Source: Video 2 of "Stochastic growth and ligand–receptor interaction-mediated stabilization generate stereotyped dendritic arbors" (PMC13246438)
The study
The authors film the branched dendrites of the PVD sensory neuron in living C. elegans, in wild type and in mutants of the dendrite receptor DMA-1 or its ligands, to study how branches grow, retract and become stable.

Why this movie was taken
It is one of the wild-type recordings that the mutants are compared with. It is a single greyscale panel showing PVD by a fluorescent label; which marker was used is not stated for this movie. PVD has a cell body and primary, secondary, tertiary and quaternary branches that together form menorah-like units. Anterior is left and ventral is down by the paper's convention. The worm was anaesthetised with levamisole under an agarose pad. Each frame is a maximum projection of a spinning disk stack (12 steps of 0.75 µm), one every 90 s. The printed clock runs from 00:00 to 120:00 (min:s). Scale bar 5 µm. Unsure: the caption says L4 stage, but the label in the frames says L3.

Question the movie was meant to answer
What do the individual dendrite branches of a wild-type PVD do over two hours at this stage?

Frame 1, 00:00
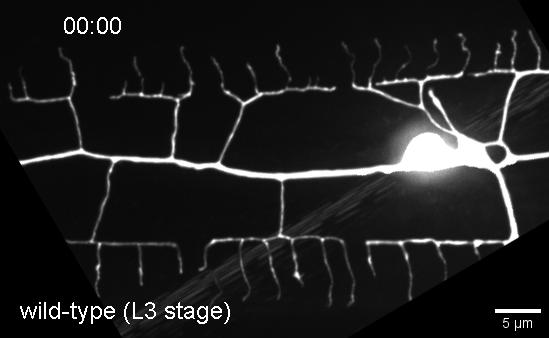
PVD is a sensory neuron that detects harsh touch and also contributes to posture sensing, and it spreads its dendrites in the thin space between epidermis and body-wall muscle. Primary dendrites run anterior and posterior from the soma, secondaries climb dorsally or descend ventrally, tertiaries turn along the body axis, and quaternaries project over the muscle. From other work, the dendrite receptor DMA-1 can drive actin-based outgrowth even without ligand, whereas binding to epidermal SAX-7 and MNR-1 with muscle-derived LECT-2 stabilises branches at their proper places (PMC12680191). The movie asks how individual wild-type branches grow, retract or stabilise, as the baseline for the mutants.

The arbor is already well advanced: all four orders are present, and menorahs line both sides of a thick primary. A second wild-type recording from this study, also labelled L3, shows secondaries and tertiaries still being built, so this neuron is clearly older and the L4 caption fits better; late L3 is not excluded, because quaternaries can form in L3 animals (PMC4169376). Quaternaries range from long processes to stubs. Gaps between dorsal tertiaries range from about 2 µm to much less: near the soma, two tertiary ends lie within 1 µm of a neighbouring menorah. Beside the soma, one stout process ends freely in a swollen tip, and just posterior to it the dendrites enclose a small loop, possibly an overlap in projection. Between the anterior and middle ventral menorahs lies a faint, quaternary-like thread with no visible link to the arbor. A single frame cannot say which ends are moving.

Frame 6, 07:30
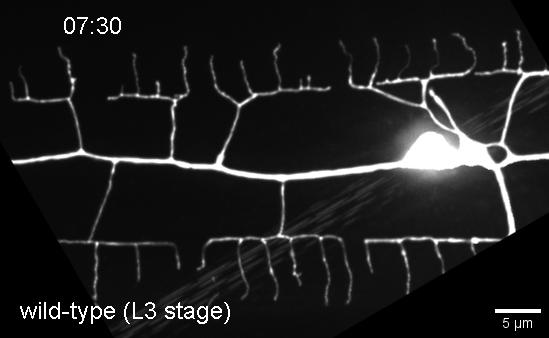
Over these 7.5 minutes PVD holds its main framework steady and limits visible remodelling to a few quaternaries. The primary, secondaries and tertiaries keep their connections, consistent with older branches already being anchored, probably through DMA-1 and its epidermal ligands.

Among the finest branches, one short stub on the dorsal menorah second from the anterior lengthens by roughly half a micrometre while another on the same tertiary shrinks slightly, so neighbouring twigs can behave differently on shared substrate. Just dorsal to the soma, a wavy quaternary bows into a smooth arc with its tip hooked anteriorly; slight body movement may contribute, so this need not be growth. A swollen, forked ventral tip thins, perhaps as membrane or cytoplasm redistributes within it.

The detached thread between the anterior and middle ventral menorahs breaks up: its middle fades by 06:00 and its upper part condenses to a bright bead by 07:30. It is probably a severed or degenerating piece of fine dendrite, although a process from another cell cannot be excluded.

The stout free-ended process beside the soma stays put, so it shows no sign of active extension here. The small loop also persists, although persistence alone cannot exclude overlapping dendrites in projection.

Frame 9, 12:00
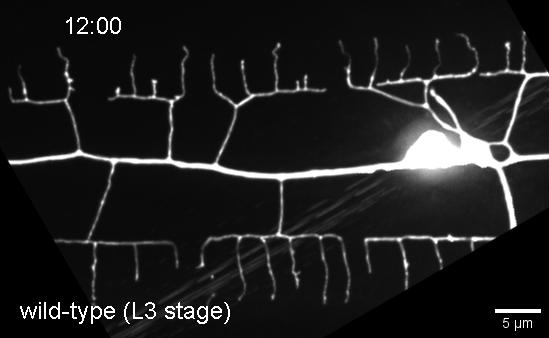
PVD keeps sampling with its smallest protrusions while the larger arbor holds. On the dorsal menorah second from the anterior, the anterior stub that had been shrinking stops and brightens by 10:30–12:00, still only about 1 µm long. Its neighbour, now about 2 µm with a bulbous tip, gains a few tenths of a micrometre. The bright tips could mark gathered membrane before renewed growth, but the label cannot show actin or DMA-1. On the most anterior dorsal menorah, small side bumps appear on the shaft of the outermost posterior quaternary, perhaps abortive side branches.

On the posterior ventral tertiary, a bright patch between two quaternaries raises a tiny dorsal bump by 10:30, which has partly subsided at 12:00. This could be a brief protrusion that failed to stabilise; a membrane swelling or cargo moving through the branch could look similar.

Most long quaternaries, the forked ventral tip, the free-ended process and the loop show no clear net change, and the broken thread is down to two beads with a faint tail. The anterior and posterior arbor separate slightly, probably through worm relaxation, so tertiary tip displacement here is not evidence of growth.

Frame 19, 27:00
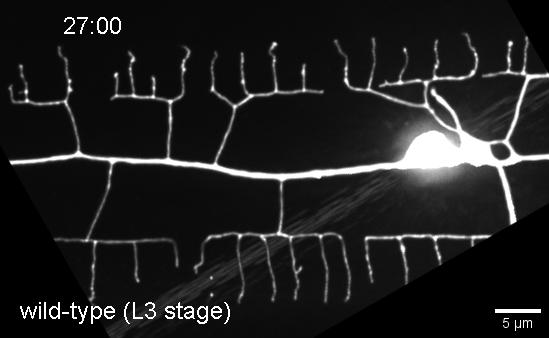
PVD now carries some of its probing through into real branches while discarding others. On the dorsal menorah second from the anterior, the formerly shrinking stub reverses and lengthens from about 1 to 2.6 µm, almost all between 15:00 and 22:30, while the stub between its longer siblings gains only about 0.3 µm. On the next menorah posteriorly, two adjacent stubs have opposite fates: the posterior one grows from about 1.7 to 3 µm while the anterior one dwindles, briefly rallies at 21:00–22:30 and is lost by about 25:30. They stay separate throughout, so this is retraction, not fusion. The second quaternary on that menorah gains nearly 1 µm.

On the ventral side, the side-branched quaternary of the middle menorah extends by roughly 1.3 µm and the most anterior quaternary of the posterior menorah by about 1 µm. The posterior ventral bump, after a brief return, is gone by 19:30. Near the soma, a small bump near a tertiary's anterior end rises into a nub around 19:30–22:30 and then shrinks, and the hooked quaternary tip shortens or straightens.

Because neighbouring twigs diverge, success is probably decided locally, perhaps by whether DMA-1 finds enough ligand to hold what actin has pushed out. The primary, secondaries, loop and free-ended process remain stable.

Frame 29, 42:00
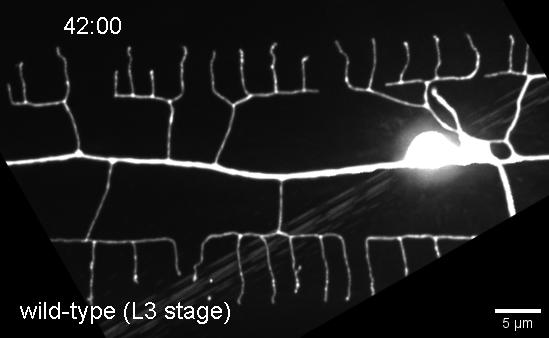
PVD is now mostly extending quaternaries that already exist, while giving up some length at tertiary ends. The clearest growth is on the posterior ventral menorah, whose most anterior quaternary gains about 1.4 µm; its tip now reaches the edge of view. Several dorsal twigs gain roughly 0.5 µm or more, including the previously stalled stub on the second menorah. The most anterior quaternary of the middle ventral menorah, whose tip had hooked anteriorly, turns ventrally and adds about 1 µm; the facing quaternary of the anterior ventral menorah grows alongside it by about 0.8 µm, leaving their tips roughly 1.5 µm apart. The side-branched quaternary on the middle ventral menorah peaks near 30:00 and then shortens by about 1 µm.

Near the soma, the tertiary's forked anterior end loses its nub and withdraws by about 0.7 µm as a quaternary on the same branch lengthens, and the third dorsal menorah's tertiary end gives up about 0.5 µm. Growth and retraction thus coexist on one branch, which fits local control, probably of adhesion and actin, better than a cell-wide switch.

A fine arc bridges the notch between soma and dendrite base from 28:30 to 33:00 and is gone by 36:00, perhaps a filopodium that found no stable adhesion. The loop, free-ended process and main framework hold.

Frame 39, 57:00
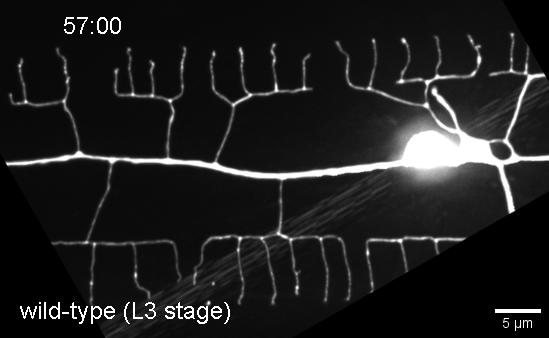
PVD keeps reallocating length among its tips: several quaternaries extend while tertiary overhangs and one terminal twig retract. The strongest growth is on the anterior ventral menorah, where a short middle quaternary gains about 2 µm and its new segment veers posteriorly. The turn could reflect local adhesion or a physical constraint, or simply undirected exploration. Its posterior neighbour gains just under 1 µm, and the formerly stalled stub on the second dorsal menorah gains about 1 µm, so stalling did not commit it to loss.

Near the soma, the tertiary's free anterior end withdraws progressively by about 1 µm, to almost the base of its first quaternary, while that quaternary persists. The third dorsal menorah's tertiary also recedes by about 0.8 µm, and the most anterior dorsal twig roughly halves, mostly after 48:00. The unsupported ends may be weakly anchored, although receptor engagement is not visible here.

Quaternary tips also make short trials. On the most anterior dorsal menorah the second quaternary forks at 52:30–55:30 and is single again by 57:00, whereas the hooked quaternary near the soma acquires a side nub by 46:30 that is still present at 57:00. The main framework, loop and free-ended process hold.

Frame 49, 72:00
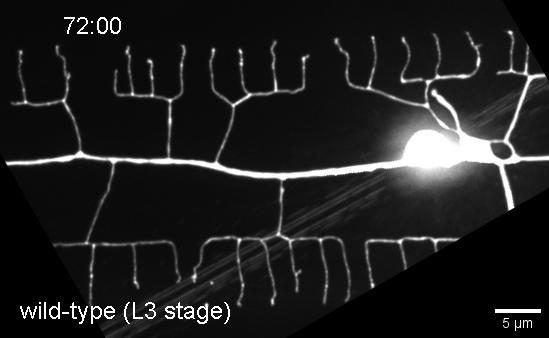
PVD now prunes more than it extends, trimming weakly held ends while keeping most quaternaries. The clearest reversal is on the anterior ventral menorah: the middle quaternary loses its newly added, posteriorly veering segment, retracting by roughly 1.5–2 µm, mostly by about 64:30. This was probably an exploratory extension that never stabilised. In other work DMA-1 can promote outgrowth without ligand but needs ligand to stabilise it (PMC12680191), which would allow such growth beyond supported ground; neither is visible here. On the second dorsal menorah, the most anterior quaternary likewise bends and lengthens at its tip around 58:30–60:00, then draws back.

Tertiary overhangs also continue to disappear. On the third dorsal menorah and near the soma, the tertiary now bends directly into its outermost quaternary, and the tertiary posterior to the soma gives up just under 1 µm of its free anterior end. In other work a tertiary tip commonly turns at a right angle to become a quaternary after self-avoidance (PMC6605669); here the squared-off ends arise differently, by removal of tertiary beyond a quaternary that already exists.

On the most anterior dorsal menorah, the dwindling end twig vanishes while its neighbour gains up to about 1 µm, again showing divergent fates on one tertiary. The side nub on the hooked quaternary persists, as do the main framework, loop and free-ended process.

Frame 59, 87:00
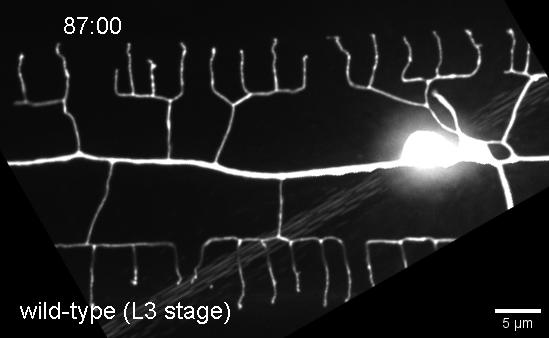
PVD now confines most of its activity to short trials at quaternary tips, with little net change in the arbor. On the second dorsal menorah, the once-stalled stub puts out a hooked side process by 81:00, is forked at 84:00, then draws this in to a thick, irregular tip with hardly any net gain. This was probably a failed choice between two directions, with actin-driven protrusions that found no lasting adhesion. On the most anterior dorsal menorah, the surviving second quaternary reaches about 6 µm near 82:30 and then gives back roughly half a micrometre.

Above the soma, the most anterior quaternary turns at its tip and sends a thin extension roughly 1 µm anteriorly, mostly late in the interval. Because this growth runs along the body axis, the tip may be exploring sideways after reaching a limit to further dorsal growth, although no boundary is visible.

The tertiary posterior to the soma loses nearly another 1 µm of its free anterior end, mostly after 79:30, while its first quaternary persists. That continues the gradual trimming of overhangs. Most other quaternaries, the framework, loop and free-ended process hold, so the surviving branches appear increasingly settled.

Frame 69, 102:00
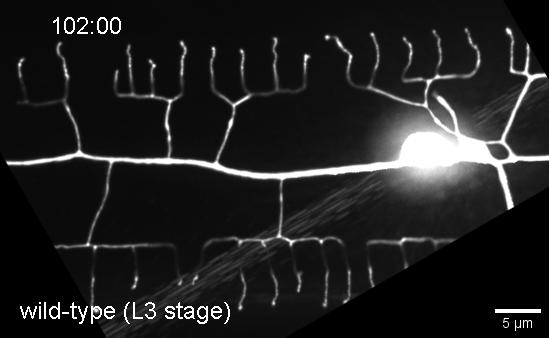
PVD is finishing several trimming jobs it started earlier, while most of the arbor holds. The tertiary posterior to the soma loses its last free anterior overhang, just under 1 µm and complete by about 97:30, and now bends straight into its first quaternary. That repeats the corner-making seen on other menorahs and supports the idea that surplus tertiary is removed back to a supported branch point, probably where DMA-1–ligand adhesion is stronger.

On the hooked quaternary above the soma, the side nub that had been present since about 46:30 disappears by about 97:30 and leaves a smooth shaft, so even a long-lived trial need not become a branch. On the most anterior dorsal menorah, the second quaternary curls its tip over posteriorly at 88:30–90:00, then loses the curl and roughly another half micrometre. The anterior quaternary above the soma keeps its sideways extension, now with a brighter tip but little further growth; the bright tip could be gathered membrane. The middle quaternary of the anterior ventral menorah lengthens by only a few tenths of a micrometre, a weak recovery after its earlier retraction. Between the ventral menorahs, the last visible bead of the broken thread fades away by about 100:30, perhaps cleared or moved out of the imaged depth.

The free-ended process looks slightly shorter, though its tip is also dimming with depth, and the loop and main framework stay in place.

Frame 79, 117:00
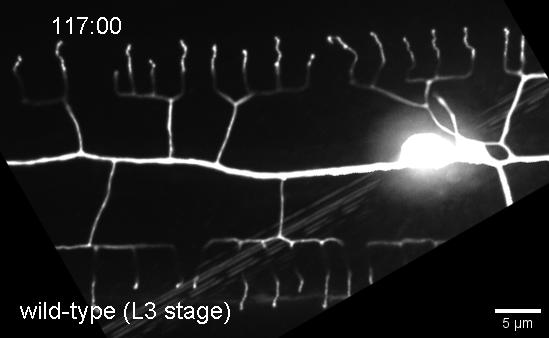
PVD ends much as it was 15 minutes earlier, still testing space at a few tips while its branch pattern holds. The clearest trial is on the third dorsal menorah, where the second quaternary sends a side protrusion of about 1 µm posteriorly from its tip. It is absent at 111:00, present at 112:30–114:00, already shorter at 115:30 and gone by 117:00, probably an actin-driven filopodium that never gained lasting adhesion. The parent branch keeps its length, so the failed trial did not cost the twig itself.

Several dorsal quaternaries also become kinked together from about 114:00. Because neighbours bend at the same time, slight body-wall movement or compression is more likely than separate growth decisions. Tertiary ends and quaternary bases fade while the distal segments stay in place, and a faint longitudinal band comes into view among the ventral quaternary tips as they do so. The tissue has therefore probably shifted in depth, so these gaps need not be pruning or breakage.

The newly made tertiary corner, the loop, the free-ended process and the main framework persist.

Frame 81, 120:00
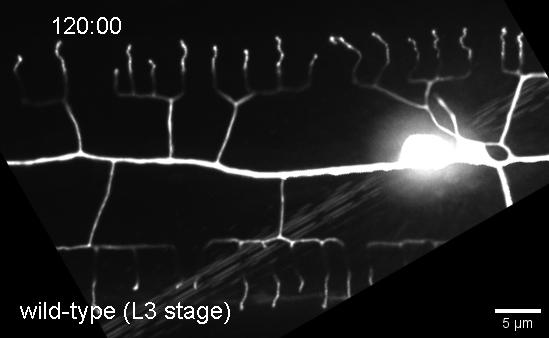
PVD makes no clear growth or retraction decision in these last three minutes. The quaternaries dorsal and posterior to the soma become wavier together, with their tips and branch points largely held. This fits the earlier reading of slight tissue movement or compression, with attached branches probably buckling rather than steering separately. Dimming at some ventral tips and quaternary bases is probably also a depth change, so it is not evidence of pruning.

Across the two hours, this wild-type neuron kept its primary, secondaries and most tertiary layout while quaternaries tried, extended, stalled or withdrew individually, and surplus tertiary ends were cut back to branch points. Adjacent twigs with opposite fates favour local control of stability, plausibly through DMA-1–ligand adhesion and actin, though neither was visible here. The free-ended process and the loop lasted throughout, so a lack of visible growth does not by itself lead to removal on this timescale.

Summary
PVD builds its menorahs by letting terminal dendrites explore and keeping only some of the new length. From other work, DMA-1 can promote outgrowth without ligand, while binding to SAX-7, MNR-1 and LECT-2 stabilises branches in place (PMC12680191); this label shows only dendrite shape. The primary and secondaries held from 00:00 to 120:00. Until about 57:00 quaternary growth was prominent: by 27:00 a shrinking stub on the second dorsal menorah had reversed into a 2.6 µm quaternary, and by 57:00 its slow neighbour had reached about 4 µm. Trimming overlapped with this growth and dominated by 72:00, when an anterior ventral quaternary had lost its newly added segment and a twig on the most anterior dorsal menorah had vanished. Free tertiary ends withdrew to their outermost quaternaries, the last near the soma by about 97:30. Brief tip trials ran throughout, including a fork at 52:30–55:30, a curled tip at 88:30–90:00 and a side protrusion at 112:30–115:30, and made up most of the later activity. Waviness and fading near the end probably reflect tissue movement and depth.

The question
For this one neuron, the movie answers clearly at the level of branch behaviour. Quaternaries extend, stall, resume or retract individually, three dorsal tertiary ends shorten, and the primary and secondaries persist. The frames at 00:00, 27:00 and 57:00 show growth; 57:00–72:00 shows retraction and loss; tertiary trimming starts by 42:00 and runs to 97:30. Adjacent twigs with opposite fates favour local control. In the sax-7 null L4 recording, by contrast, many higher-order branches differ between the start, middle and end. A rough count gives about 5–10% of fine-branch length gained or lost per 15 min here in mid-movie against 20–40% there, one animal each.

It answers only partly how often branches become stable. One anaesthetised animal gives no population rates, 90-second sampling can miss brief filopodia, some tips leave view, and late depth changes hide bases. It does not show what stabilises a branch. The printed L3 is doubtful: the study's other wild-type L3 movie shows a far less complete arbor, so the L4 caption fits better, though late L3 is not excluded.

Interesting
1. Dorsal tertiary trimming widens the spaces between neighbouring menorahs: the gap posterior to the third menorah goes from about 2 to over 4 µm between 00:00 and 102:00, about 2 µm of it by withdrawal and the rest by slight stretching. The withdrawal is fairly certain. Two of the three trimmed ends, both near the soma, began within 1 µm of a neighbour, which fits self-avoidance (contact-triggered in other work, PMC6605669); the third was about 2 µm away and no contact was seen, so poor support beyond the last quaternary is as likely. Filming netrin-pathway (UNC-6/UNC-40) mutants, or labelled SAX-7 alongside PVD, would help separate these.

2. A slow, once-stalled stub becomes a long quaternary, whereas a side nub lasting about 50 minutes (46:30 to about 96:00) disappears. Age or inactivity therefore predicts fate poorly here. I am confident of these cases, not of a rule. Tracking many tips with actin and DMA-1 reporters could reveal what precedes each outcome.

3. The stout free-ended process and the small loop beside the soma both persist, whereas a detached thread between two ventral menorahs breaks into beads by 18:00, the last gone from view by about 100:30. The process might be an arrested branch, the loop self-fusion or overlap, and the thread a severed piece of fine dendrite or part of another cell. Their behaviour is clear, their identities uncertain. Photobleaching across the loop and EFF-1 fusogen mutants would test fusion; longer filming, begun earlier, would test arrest and show where the thread came from.

